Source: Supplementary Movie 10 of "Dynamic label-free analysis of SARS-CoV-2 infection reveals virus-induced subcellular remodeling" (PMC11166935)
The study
The authors combine label-free holotomographic microscopy, which maps refractive index, with machine-learning segmentation to follow cells and their organelles over time in cultures with or without SARS-CoV-2.

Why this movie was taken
It is one of five representative movies of U2OS cells stably expressing the ACE2 receptor and infected with the Wuhan strain ("W" in the frame); other movies show uninfected and other comparison conditions. No dye is used. Right panel: refractive index alone, where brighter means higher index, which is linked to biomolecule content (dry mass). Left panel: the same field with computed masks: nuclei cyan, nucleoli magenta, mitochondria red, lipid droplets green; thin pale lines appear to be the cell segmentation outlines. Masks are predictions, not stains. Images are maximal projections from -2 to +6 µm around focus. The printed clock runs from 00h00min to 22h00min, apparently about 30 min per distinct frame (inferred). Imaging is said to start 3 h after infection; whether the clock counts from infection or imaging start is unsure. Scale bar 20 µm.

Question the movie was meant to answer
How, if at all, do the cells and their segmented organelles change over time after addition of the virus?

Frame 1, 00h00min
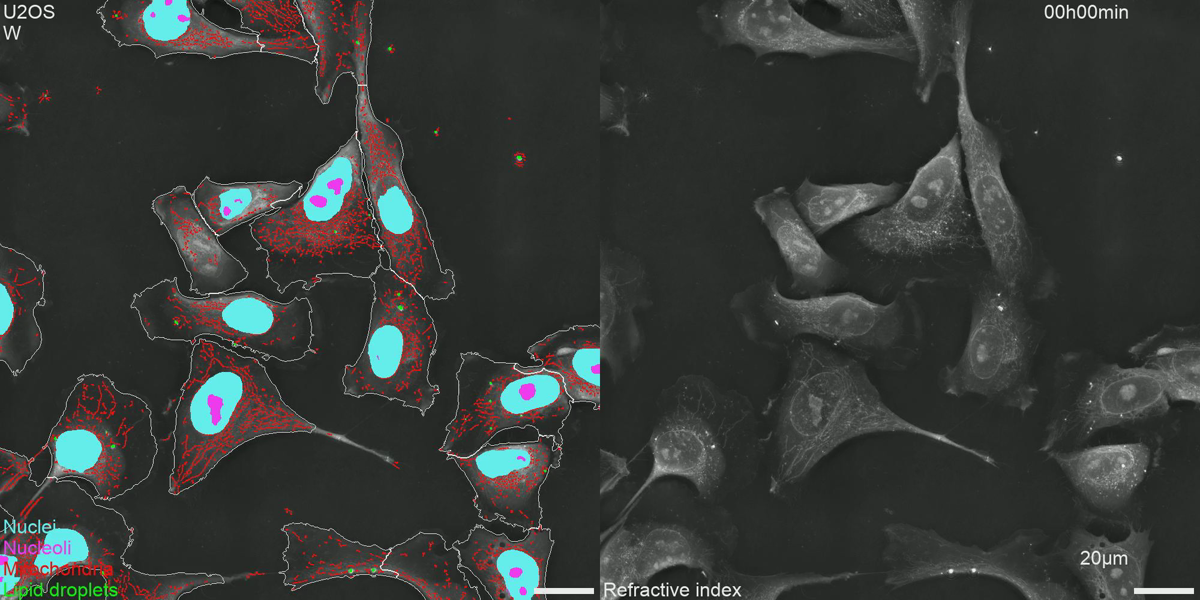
These are human osteosarcoma cells that attach, spread and crawl on the dish, and they have been given ACE2, the receptor bound by the SARS-CoV-2 spike. In other work, bound virus enters by fusing with the plasma or endosomal membrane, then remodels the endoplasmic reticulum into replication compartments and diverts host translation and lipids. Spike that reaches the surface of an infected cell can also bind ACE2 on a neighbour and fuse the two into a syncytium. The movie asks whether such takeover shows in nuclei, in nucleoli (where ribosomes are assembled), in mitochondria, in lipid droplets, or in cell boundaries.

At this point the cells look healthy and separate. They are flat and spread, some with thin lamellae or long tails, and the segmented cells each hold one smooth oval nucleus. Several touch, notably the central group, giving fusion a possible route, but outlines still divide them. Mitochondria form threads and short rods, dense around nuclei and sparse in the lamellae; lipid droplets are few and small. Nucleoli are compact and dense; some nuclei lack a nucleolar mask although the refractive index shows one, so that absence is not biological. Nothing here reveals which cells are infected; early entry would probably be invisible.

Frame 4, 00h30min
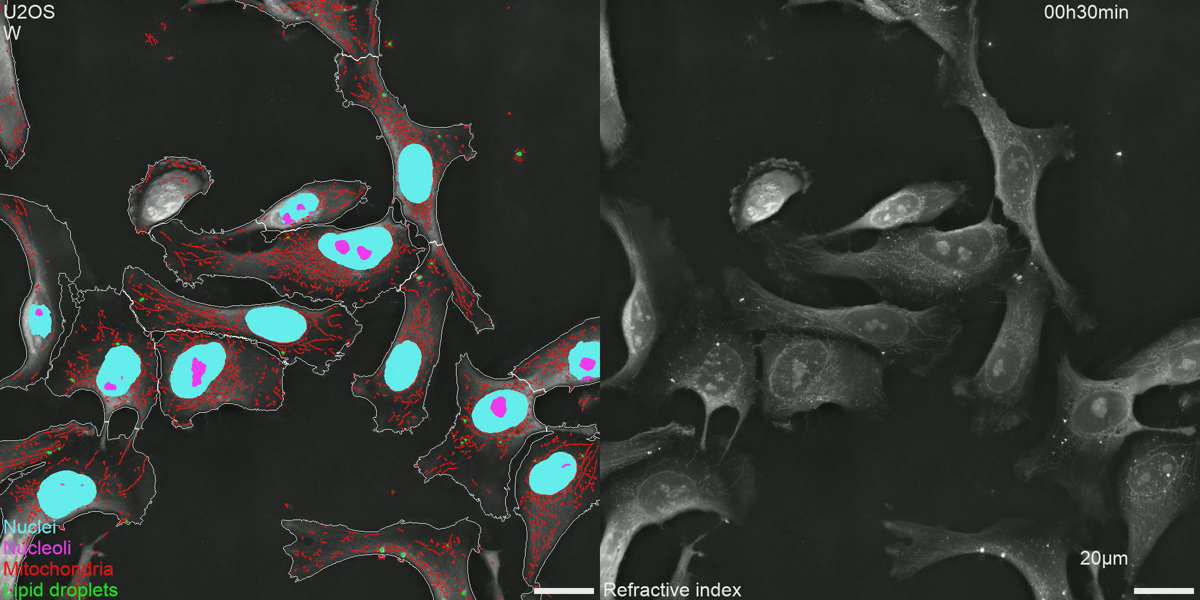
The cells are crawling, and their actin-driven fronts and contracting rears account for most of the change. The fan-shaped cell with two nucleoli has swung round and stretched into a long process, its nucleus moving about 20 µm. The triangular cell has pulled in its long tail, shifted up against the elongated cell above it and become compact. Mitochondria follow these shapes: they line up as long threads in the stretched cells and look shorter and more scattered in the compact one. This is probably redistribution along microtubules as the cell changes shape, since fragmentation by infection should not track cell shape so closely.

One small cell has drawn up into a thick, dense body behind a thin, ruffled, crescent-shaped lamella. Its higher index probably reflects contents gathered into a smaller footprint; the spread rim argues against full mitotic rounding or collapse.

Fusion is not evident: cells making new contacts keep their boundaries and single nuclei, and lipid droplets remain sparse. Nothing here needs the virus to explain it.

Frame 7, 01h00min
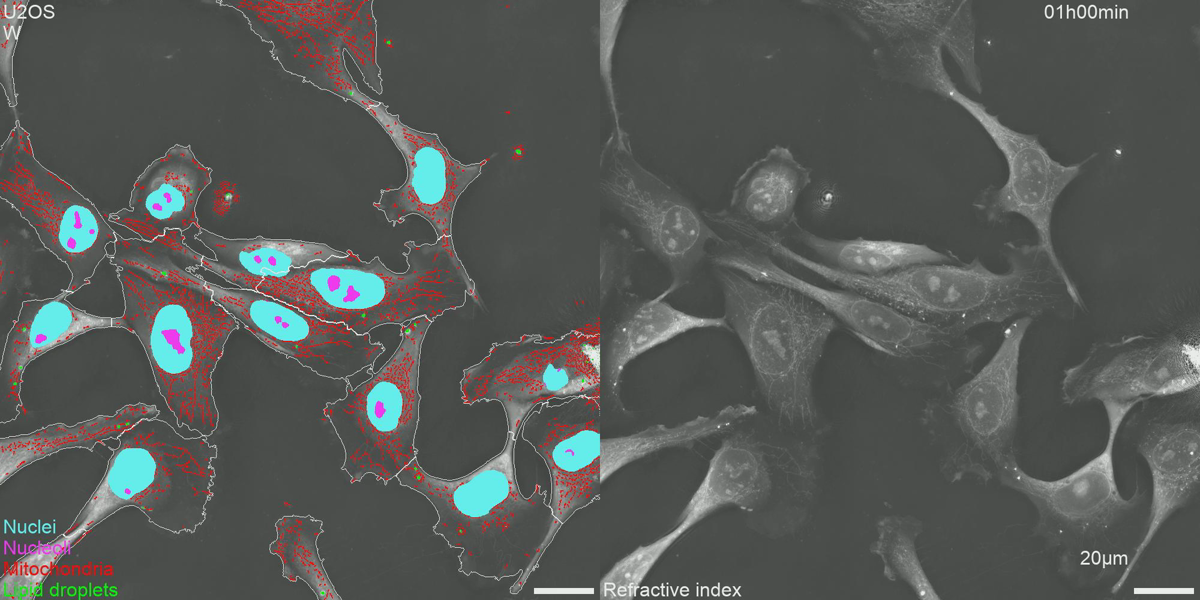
The small compact cell has spread again: its body has thinned enough to show one nucleus with two nucleoli. That supports temporary contraction during crawling rather than mitosis or death. The overall grey level also changed, so the flattening is better evidence than dimming.

Other cells keep crawling. At lower left, a nucleus has moved about 20 µm behind a broad lamella, with a thick tail trailing, as expected when protrusion leads and the rear contracts. Neighbours that have moved apart stay joined by thin tethers, probably lingering adhesions. In the central cell, now elongated, mitochondria follow the new axis, again tracking shape.

The central cells are packed more tightly, but fusion is not supported: each still has its own nucleus, and the outline cutting through one nucleus more likely reflects overlapping cells. Lipid droplets remain few. A very dense mass at the right edge could be a rounding cell or debris; this frame cannot tell. No infection effect is evident.

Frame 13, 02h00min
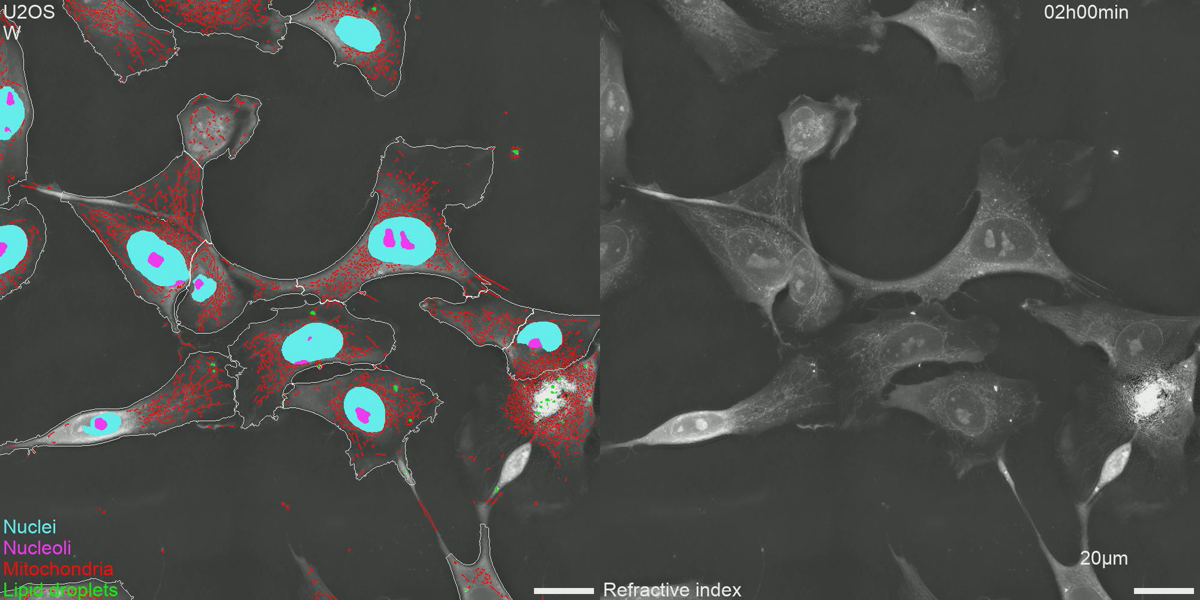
The crowded central cells are pulling apart, showing that earlier close contact did not commit them to fusion. The large cell with two nucleoli has moved away and raised a broad lamella, and a narrow cytoplasmic bridge still links it to its former neighbour; the bridge probably reflects adhesions yielding more slowly than the cell bodies move. The middle cell has spread separately, and each keeps one nucleus. At lower left, a leading process entered first and its dense, nucleus-bearing body followed, with branched mitochondria filling the front, as in a crawling cell whose rear contracts.

The dense mass at the right edge now lies amid flat, spread cytoplasm, so whole-cell rounding fits less well. It could be packed vesicles and lipid, or debris on or inside the cell; droplet and mitochondrial masks there are unreliable, so it is not evidence of virus-driven lipid storage. The small compact cell has again drawn in and lost its nuclear mask, yet refractive index still shows its nucleus. No clear infection effect appears.

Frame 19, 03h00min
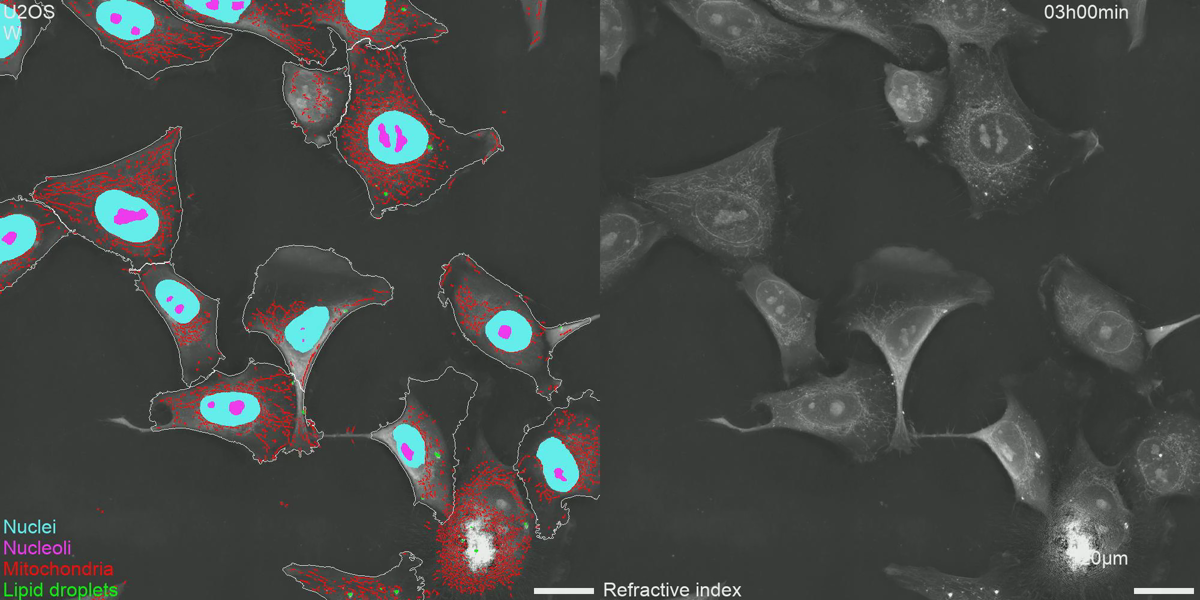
The cells are dispersing by releasing their rears. The large cell with two nucleoli first stretched a long tail toward its old neighbour, then withdrew it and spread compactly, its nucleus advancing about 35 µm in the hour. The "bridge" I described earlier was therefore mostly its trailing tail. The small cell that lay under the neighbouring cell emerged with its own nucleus, which supports overlap, not fusion.

The lower-left cell's dense body flattened as it moved in, so its high index probably reflected thickness. The middle cell now has a broad, nearly mitochondria-free lamella and a narrow, dense rear, suggesting actin-rich protrusion in front while most organelles stay near the nucleus.

The very dense mass has travelled about 55 µm with spread cytoplasm, and a nucleus is visible beside it. It therefore probably lies in or on a motile cell; collapse is unlikely, though its composition remains unknown. Lipid droplets stay sparse, nuclei single, and no effect of infection is distinguishable.

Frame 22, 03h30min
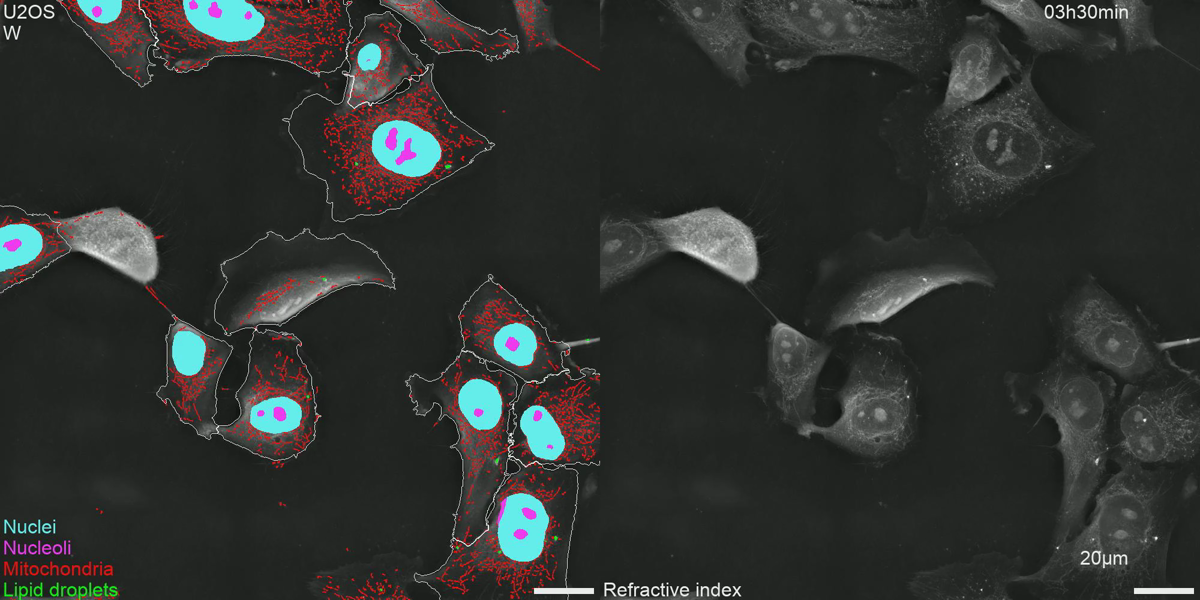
The middle cell has completed a crawling step: its rear tail has let go and been reeled in, so the body snapped into a crescent behind its broad lamella. Its nucleus, unmasked but visible by its elongated nucleoli, is squeezed against the concave rear edge, probably by actomyosin contraction. The tethered spindle-shaped cell has lost its thread, flattened and carried its nucleus about 25 µm into a group of neighbours. Boundaries there persist and nuclei stay single, so contact still has not become fusion.

The very dense mass has gone, and the cell beside it remains flat, with an intact nucleus, two nucleoli and thread-like mitochondria. It was therefore more probably debris resting on the cell than vesicles or stored lipid within it.

The triangular cell at left has abruptly contracted into a dense body, leaving thin retraction fibres, and has probably begun mitosis. Its nuclear rim and large nucleolus, plain half an hour ago, are replaced by an even, granular interior, as expected when the envelope and nucleolus disassemble. The cells that drew in while crawling kept a visible nucleus. Thickness could hide the nucleus and injury is possible, but nothing ties the change to infection.

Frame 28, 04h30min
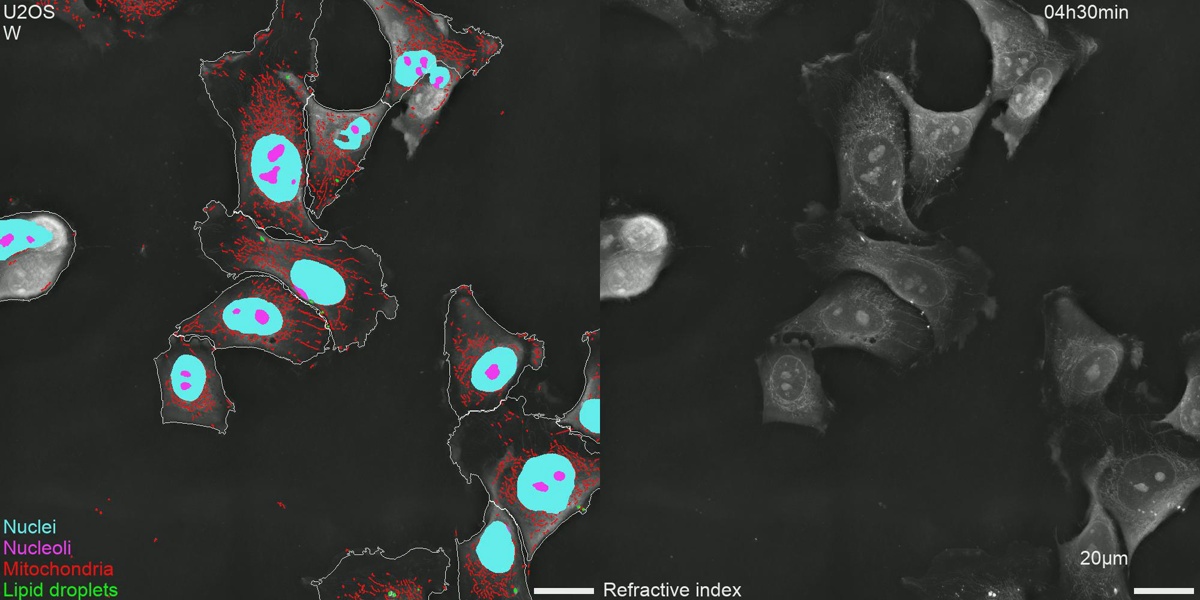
The densely contracted cell at left has probably divided: by 04h00 it had become two near-equal spheres joined by a narrow waist, as expected when an actomyosin ring cleaves a mitotic cell, and this followed the loss of its visible nucleus. Chromosomes are not resolved, so blebbing from injury remains possible. The pair is still dense, one lobe round and the other broader, perhaps starting to re-spread, and both press on a flat neighbour whose nucleus lies at the field edge. If this is division, that cell could still complete its cycle, but its infection status is unknown.

The crescent cell has re-spread along a new axis; its squeezed nucleus is smoothly oval again and its mitochondria form long threads, so the distortion was mechanical and reversible. The large cell with two nucleoli released its rear, elongated and carried its nucleus about 40 µm. At top, two nuclear masks run together, but refractive index shows one cell overlapping another, so fusion is not supported. Lipid droplets stay sparse, with no clear infection effect.

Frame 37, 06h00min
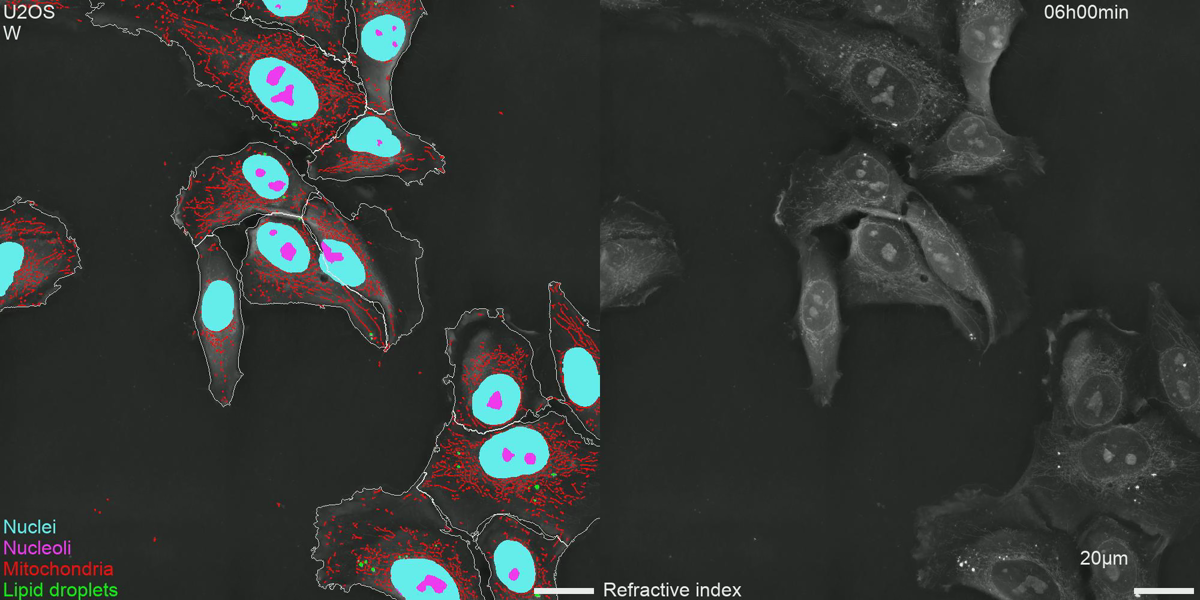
The cells keep crawling, and two earlier ambiguities narrow. The dense two-lobed body at left re-spread: at 05h00 a flattening cell with a round nucleus and several nucleoli lay beside a second, still dense cell behind an outline, and only one flat cell with mitochondria stays in view. That makes lethal injury unlikely and fits two daughters re-spreading after mitosis, one leaving the field. A flat neighbour also lay at this edge, so which cell remains is not certain. The dense cell under its neighbour at top emerged with its own nucleus, confirming overlap.

The triangular cell beside the large upper cell left its place, moved its nucleus about 30 µm into the central group and spread a mitochondria-filled front. The former crescent cell drew out a long tail, then withdrew it; its narrow nucleus overlaps the neighbour's edge, yet both nuclei remain distinct. The small cell below became a spindle with a trailing tail, probably under traction.

Droplets are clearer in the lower-right cells, partly because a droplet-bearing cell entered the field. Infection need not explain this, and no fusion is evident.

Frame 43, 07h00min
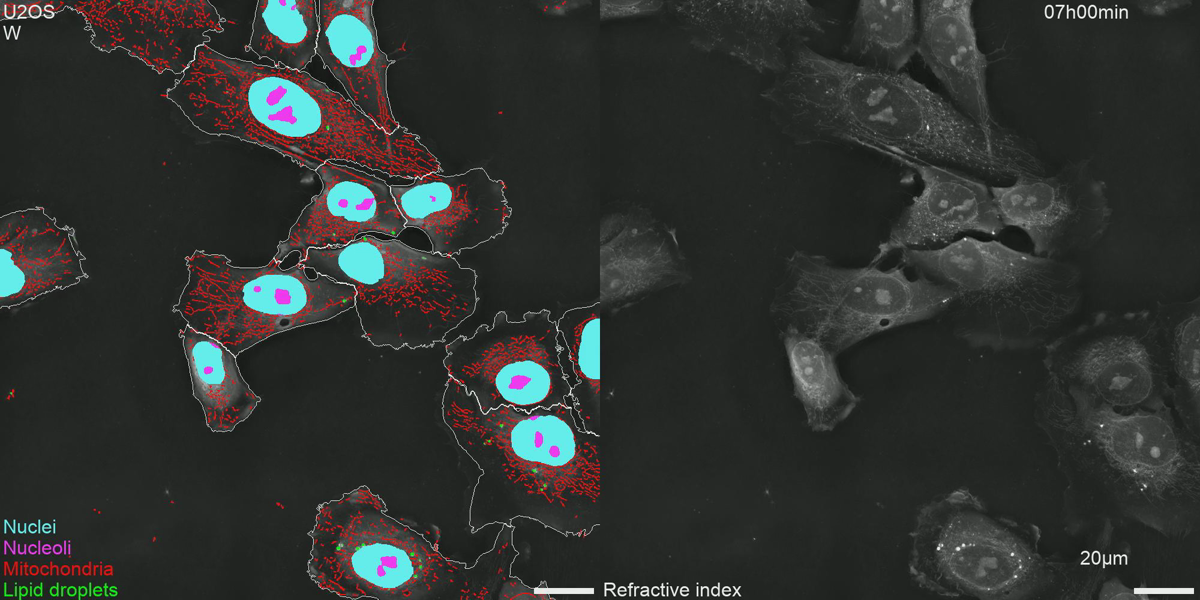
The central cells are rearranging by crawling past one another, and their contacts are proving reversible. The triangular cell first withdrew its left-hand lamella, narrowing to a thread toward the spindle-shaped cell, then carried its nucleus about 30 µm away. The spindle cell became denser and shorter while spreading a new front away from the group, which fits release of the tension I suspected earlier. As the cells separate, gaps open between their bodies, bridged by narrow contacts. The former crescent cell now has a broad lamella, with mitochondria fanning into its inner part. All these cells remain single-nucleated, so fusion still finds no support.

In the cell with two nucleoli, a small round low-index spot beside the nucleus travels with it. It is probably a fluid-filled vacuole, though a hole through thin cytoplasm is possible; one such spot does not indicate infection.

The lower-right cell has left its neighbours, and its droplets now flank the nucleus. That may be redistribution during crawling; because the cell was partly cropped before, new lipid accumulation cannot be inferred.

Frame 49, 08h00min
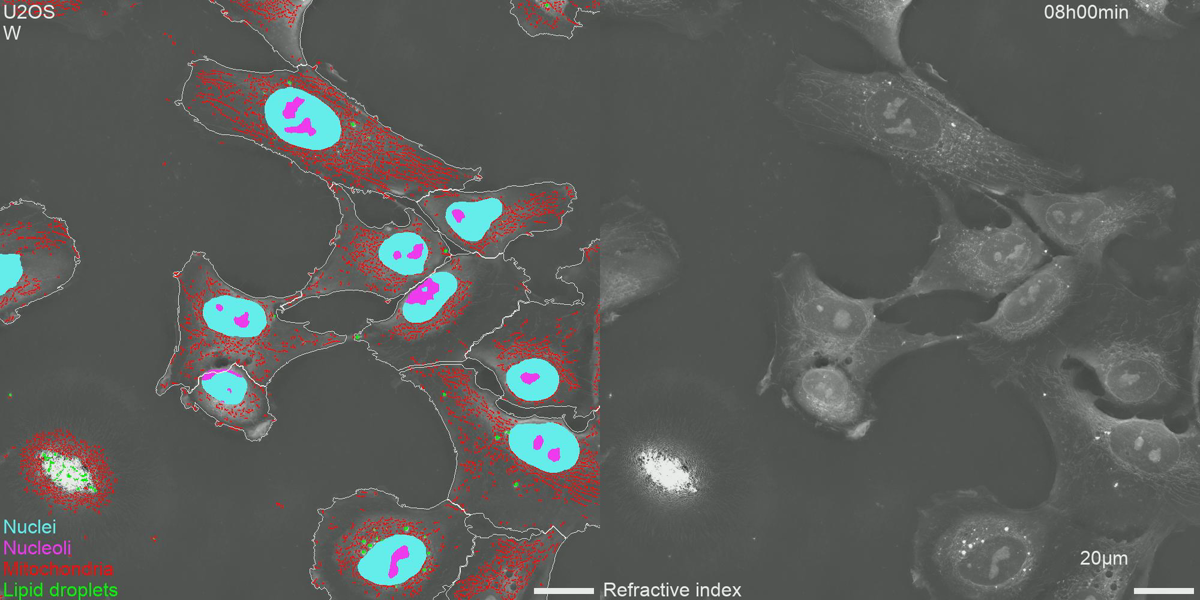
The central cells keep pulling apart, their contacts drawn into strands. As the cell with two nucleoli moves about 15 µm outward, its trailing side thins into a process still touching the former crescent cell, and the gap between them widens. That neighbour's nucleus has turned and narrowed against its rear edge while the lamella spreads ahead, repeating the mechanical squeezing seen earlier. The small cell below has become a compact, dense disc with an intact nucleus and a little ruffled rim. Several low-index spots at its border with the cell above could be vacuoles or gaps between the cells. Nuclei stay single and outlines separate, so fusion is still unsupported.

A very dense, irregular body has appeared within half an hour on previously empty substrate. It is probably settled debris or a detached dead cell, since no resident cell was seen collapsing there. Mitochondrial masks turned more punctate field-wide as this body shifted the image contrast, so I would not read that as fragmentation; its own organelle masks are unreliable.

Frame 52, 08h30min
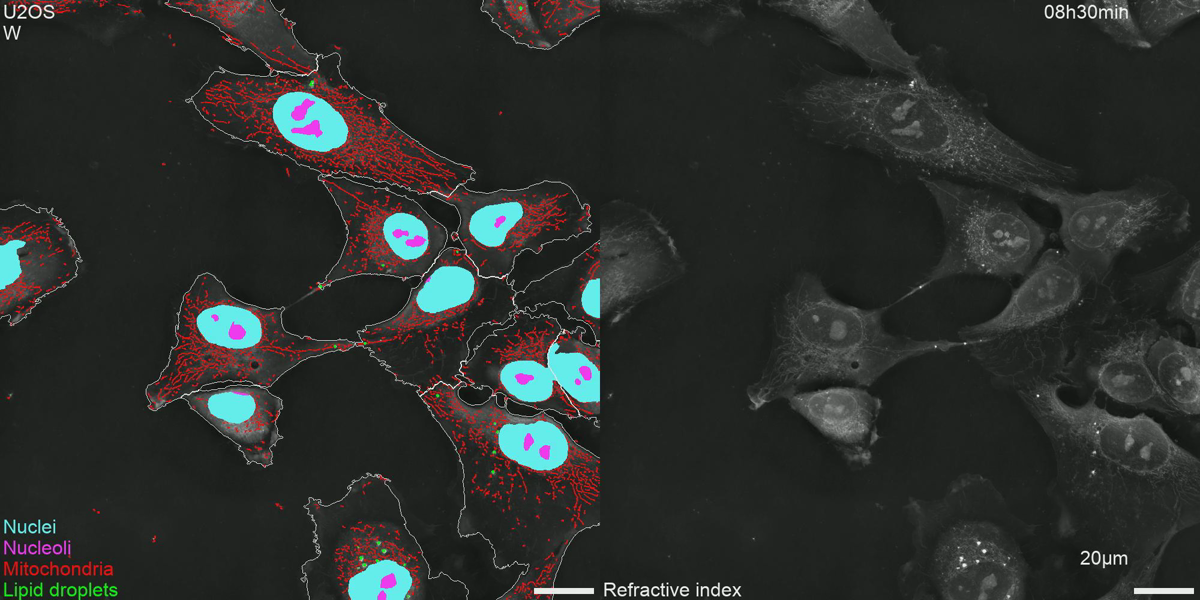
The cells keep loosening and remaking contacts. A cell has crawled in at the right, bringing its nucleus against that of the cell with one nucleolus. Two intact nuclear rims remain in the refractive index, so this is probably close apposition or overlap. It is also the arrangement from which a syncytium could form, and whether the nuclei separate later will be informative.

The former crescent cell's nucleus has broadened as its body shifted about 6 µm, again consistent with relief of mechanical squeezing. Its missing nucleolar mask is not nucleolar loss, because nucleoli remain visible by index. The small compact cell has spread into a wedge; most low-index spots at its border have vanished, favouring transient gaps, although one round spot inside its neighbour could be a vacuole.

The very dense body has gone, supporting drifting debris or a detached dead cell. Mitochondria are again segmented as threads in many cells, confirming that the punctate pattern was largely a contrast effect. Droplets stay sparse, clustered mainly in the bottom cell, which already had them.

